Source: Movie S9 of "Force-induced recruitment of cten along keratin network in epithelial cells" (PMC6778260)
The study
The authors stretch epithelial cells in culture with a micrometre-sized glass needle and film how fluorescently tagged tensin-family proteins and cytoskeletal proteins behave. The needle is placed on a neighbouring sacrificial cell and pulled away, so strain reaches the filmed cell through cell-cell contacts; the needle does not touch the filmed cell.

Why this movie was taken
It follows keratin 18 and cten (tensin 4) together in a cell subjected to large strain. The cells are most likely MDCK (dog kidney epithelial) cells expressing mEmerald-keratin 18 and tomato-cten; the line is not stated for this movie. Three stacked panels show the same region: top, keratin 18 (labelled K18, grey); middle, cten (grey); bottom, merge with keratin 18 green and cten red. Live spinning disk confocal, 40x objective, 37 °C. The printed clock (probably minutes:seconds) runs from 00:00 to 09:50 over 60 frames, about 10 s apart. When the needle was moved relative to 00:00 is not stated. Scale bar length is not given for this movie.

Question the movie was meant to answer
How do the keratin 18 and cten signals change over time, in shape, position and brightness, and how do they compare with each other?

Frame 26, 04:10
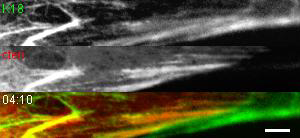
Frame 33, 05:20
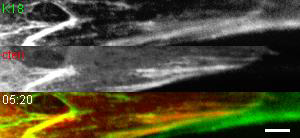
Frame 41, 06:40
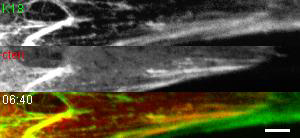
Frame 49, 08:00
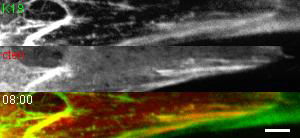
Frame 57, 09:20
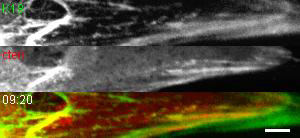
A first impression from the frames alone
Cten stays on both severed pieces for about six minutes. Seen: the recoiled stump and the far fragment remain cten-rich from 03:50 to 09:50, although the stump has given back part of its stretch. If cten binding needed ongoing tension and exchanged quickly, the stump should fade. Inference: slow unbinding, a tension-independent pool, or residual load through the keratin fan behind the nucleus. The stump is near display saturation, so a modest loss could be hidden.

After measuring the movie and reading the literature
Cten stays on both pieces of torn keratin
In one filmed cell, the protein cten stayed on both pieces of a torn, overstretched keratin bundle for about six minutes, as the source paper itself reports; how fast it leaves the brighter piece cannot be measured from this clipped video.

Nothing in this movie measures tension or cten exchange, and the stump is clipped at display white, so its rate of loss cannot be settled. What can be seen is simpler. In one cell, one cten strand on stretched keratin parts between about 03:20 and 03:50, and 2 of 2 resulting pieces are still rich in cten at 09:50.

The authors report exactly this: cten 'remained localized along broken keratin fibers despite the release in tension (Movie S9)'. Their second figure then shows, in 28 measurements, that cten leaves more slowly after longer stretch. The finding is therefore real and already in print.

Two qualifications remain. The first concerns constancy. On the far piece, which is not clipped, cten above local cytosol falls by about a quarter from frames 25-30 to 55-60 while keratin changes little. On the stump, my tests disagree. Fits to the unclipped flanks suggest a loss near 0.08 per minute close to the tip and none further back; fitted height alone gives the reverse; and a width measure that needs no fit shows no consistent loss. Brightening cytosol beside the stump disturbs all of them. A steep loss is excluded, a modest one is not. I had proposed a gradient of loss from the tip; the extra test contradicts it and I withdraw it.

The second concerns load. The keratin apex gives back only about 15 of 25 pixels gained during the movie, and the far piece keeps being drawn outward. 'Release in tension' may be partial.

Movie S10 shows that a fade can be detected: the one fibre that can be followed there falls about 0.4 per minute after release. Two cruder regions in that movie showed no fall, probably because they do not isolate a fibre. In S7, the brightest cten also drops late, under what looks like held stretch, so fading alone does not report unloading. S6 stops too soon after retraction to help, and no other opened movie shows a tear.

The published trend would predict about 0.29 per minute after 3.8 minutes of stretch and 0.06 after eleven. The S9 bundles were loaded before the clock began, for an unknown time. Slow unbinding after long stretch, residual load, or both would fit; this movie cannot choose. Searches found no separate report on cten at torn keratin; the nearest other paper opened concerns loading memory in purified keratin filaments. What is new is only a rough rate for one fragment.

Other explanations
1) Residual load alone, 25%. For: the apex keeps about 10 of its 25 px of displacement and the far piece is still drawn outward. Against: apex recoil shows some load was lost. No force readout.
2) Clipping hides a steep fade, under 5%. For: stump core is at 250-255 throughout. Against: flank fits and fit-free widths both exclude a steep loss, and the unclipped far piece keeps cten. Clipping can hide a modest loss.
3) Condensation on recoil offsets loss in the stump, 40% as a contributor. For: stump K18 integrated signal rises 613 to 881. Against: K18 is clipped too and may include other bundles. Does not explain the far piece.
4) Non-exchanging, tension-independent pool, 10%. For: no consistent stump loss in the fit-free test. Against: far piece declines; the S10 lower fibre fades.
5) Cten on actin running beside keratin, 10%. The paper reports cten on peripheral actin bundles; no actin channel here.

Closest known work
Nearest, opened: PMC6778260 (the source): same movie, same observation, same explanation; what is left as new is only a rough rate for one far fragment. Opened in passages: PMC10273143, single K8/K18 filaments keep a length memory of loading while stiffness does not; purified filaments, no cten. Search openings only, not opened: PMC11118565, zyxin assemblies bridging broken actin; PMC13558057, keratin bundling in stretched epithelia.

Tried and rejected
A gradient of cten loss from the stump tip backwards, claimed in my first draft: withdrawn, because fitted height and fit-free width give the opposite order to fitted width x height. A firm one-third loss on the stump: withdrawn as method dependent. Stump peak and bright-pixel counts: clipped. Red merge channel as a second readout: also reaches 255. S10 fit slope over 3-6.5 min (-1.05/min): fits fail once the fibre is nearly gone. S7 as bleaching control: cytosol falls 105 to 44 and the brightest cten later falls 246 to 143 under what looks like held stretch, so bleaching and unbinding cannot be separated there; this also means cten fading need not require release. S6 as a second release: too short.

